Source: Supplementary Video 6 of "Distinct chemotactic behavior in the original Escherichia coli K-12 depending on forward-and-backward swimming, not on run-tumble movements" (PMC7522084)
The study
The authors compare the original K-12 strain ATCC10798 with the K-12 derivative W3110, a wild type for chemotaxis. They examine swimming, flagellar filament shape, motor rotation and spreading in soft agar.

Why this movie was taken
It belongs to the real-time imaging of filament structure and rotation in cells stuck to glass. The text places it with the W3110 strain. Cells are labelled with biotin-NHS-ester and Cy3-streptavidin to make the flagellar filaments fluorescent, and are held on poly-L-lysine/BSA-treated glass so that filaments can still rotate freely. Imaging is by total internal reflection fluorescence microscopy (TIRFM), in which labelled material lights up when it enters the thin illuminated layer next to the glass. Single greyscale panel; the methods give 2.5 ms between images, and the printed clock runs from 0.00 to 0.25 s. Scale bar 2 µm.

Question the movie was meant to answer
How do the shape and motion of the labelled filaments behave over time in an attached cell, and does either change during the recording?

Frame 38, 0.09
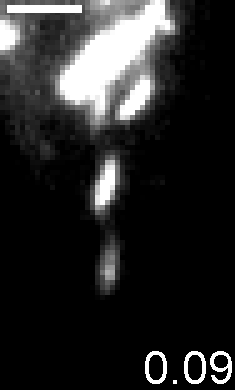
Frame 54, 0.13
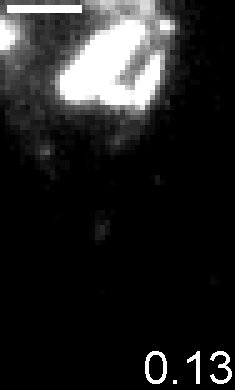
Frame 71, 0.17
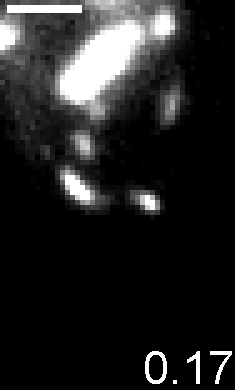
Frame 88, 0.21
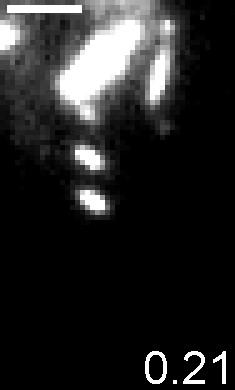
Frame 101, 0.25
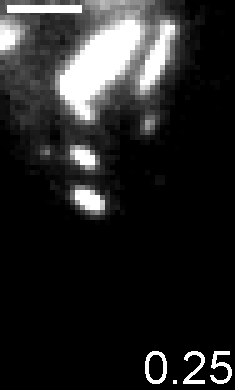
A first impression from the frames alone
The unconverted distal piece seems to stay a normal helix and swings as an arm through roughly 50° before it is absorbed. Seen: in frames 63, 66 and 69 the last two bright segments lie about 2.2-2.3 µm apart by my reading of the sheets, the normal pitch. The line joining them points about 40°, 48° and 58° away from the original filament axis, reaching about 80° at frame 71 and 90° or more at frame 72. The pair then shortens and fuses into a U-shaped band by frame 75. Measured against this tilted local axis, the segments slant by about 15-25° in the same sense as the original normal turns. Inference: the opposite slant on screen in these frames does not by itself show reversed handedness. The outer pair can be left-handed normal filament hinged on a short basal stretch about 1.1-1.2 µm per turn. The boundary would lie near the middle segment and pass outward mostly between frames 69 and 75. This sharpens Note 7, which took the opposite slant as evidence for conversion. Other work already describes normal/semicoiled hybrids with an angle between the parts; the progressive swing at millisecond resolution is what deserves attention.

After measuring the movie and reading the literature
Switching flagellum is briefly half old, half new
In one filmed reversal of a bacterium's motor, the outer part of the tail filament kept its old left-handed corkscrew shape for about 20 ms and swung aside, while the part near the cell already had the new tighter shape, which then took over the rest.

What cannot be tested comes first: there is no depth information, so handedness rests on the authors' slant convention; a bundle moving as one filament cannot be told from a single filament; and frames 54-61 show almost no outer filament. Everything below is one event in one cell.

The first reader was right about the frames and, in the main, about their meaning. Before the motor reverses, near-glass turns are 2.22±0.07 µm apart and lean about -18° from the axis. At the end they are 1.13±0.04 µm apart and lean about +50°. In between, at frames 63-70, two outer segments look reversed on screen only because the whole outer piece is tilted. Along their own joining line they keep the old spacing (2.16-2.40 µm) and the old sense of lean.

Helix models that recovered the known forms before and after the switch chose a normal left-handed helix for this pair in 8 of 8 frames. I then ran the test the reader proposed, a continuous two-part filament with a free junction. A right-handed short-pitched base with a left-handed normal end won in 5 of 5 frames (69-73). The end shortened from 2.8 to 1.4 µm as the junction moved outwards about 1.1 µm. The axis of the outer piece turned from 40° to 73-79° over frames 63-71, and the last turn fused into a shrinking band by frame 76.

Some measurements go the other way or are weak. Light joining the two segments is absent at 63-64 and clear only from 69. The base is hidden before 69, so a bent, unconverted filament remains possible then. Two-part margins are small at 72-73. Semicoiled and curly bases are hard to separate. The reader's 90° or more at frame 72 is not a real axis angle. In Video 7, the reverse change, the joining line moved only about 4° over frames 103-107, so a large swing should not be generalised.

The hybrid state repeats in 2 of 5 movies opened, one of them judged only by eye. It is not new: the supplement says of Video 7 that left- and right-handed parts were combined in one filament, also in another bacterium, and prints these Video 6 frames without comment. Older work, recalled but not openable, probably describes base-first conversion. What is added is a measured time course, and a correction for this movie: the opposite screen slant of the outer pair is not yet converted filament. Why the arm swings is untested.

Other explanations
(1) Outer pair already right-handed, as the slant on screen suggests: 0 of 8 single-helix fits and 0 of 5 two-part fits prefer it. 0.03.
(2) Outer pair belongs to another filament, e.g. the one at the right of the cell. For: no clear bridge at 63-64. Against: that filament stays separately visible, and bridge, fusion and the continuous two-part fit join the pair to the base from 69. Not fitted as a two-filament model. 0.06.
(3) Normal filament merely bent, no conversion yet: left-handed + left-handed with a free kink loses in 5 of 5 frames at 69-73 (0.860 falling to 0.626). Not excluded at 54-68, where the base is hidden; 0.2 for those frames.
(4) Swing is an apparent effect of rotation through the lit layer. Against: fitted tilt stays within about 0.03 of flat. Only near-glass moments are visible, so cause remains open.
(5) Drift, splice or display artefact: cell and background spot stay put, no repeats. Below 0.01.

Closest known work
Nearest opened: PMC7522084, the source. Same: left- and right-handed parts combined in one filament. Different: stated for Video 7 (curly to normal), with no angle, junction position or length measured. Left as new: the measured angle, junction travel and shrinking left-handed end for one normal-to-short-pitch event.
PMC11853445 (passages opened): normal becomes semicoiled or curly on reversal; no hybrid in the passages returned.
PMC7326100 (passages opened): polymorphic change as background only.
PMC5658443 (searched inside): only reference-list hits.
PMC3605589 (abstract only): model of uniform helical forms.
Turner, Ryu and Berg 2000 (tried as PMC101988, not in the open collection). Recalled as showing base-first conversion with hybrids in E. coli; also Macnab and Ornston 1977, Hotani 1982, Darnton and Berg 2007. Leads only, but they probably cover the basic phenomenon.

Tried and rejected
Right-handed, mirrored and curly single helices for the outer pair, including free pitch and radius with some starts at coiled radius 0.78 µm. Two-part alternatives: right-handed base with mirrored-normal, semicoiled or curly end, and left-handed + left-handed with a kink. Low-threshold pairings at 72-74 were dropped because they pair the fused band with the base. Not run: two-filament model, curly base + left-handed end, two-part fit before frame 69, fits in Videos 7 and 11. Seven searches found no direct description of a swinging arm.

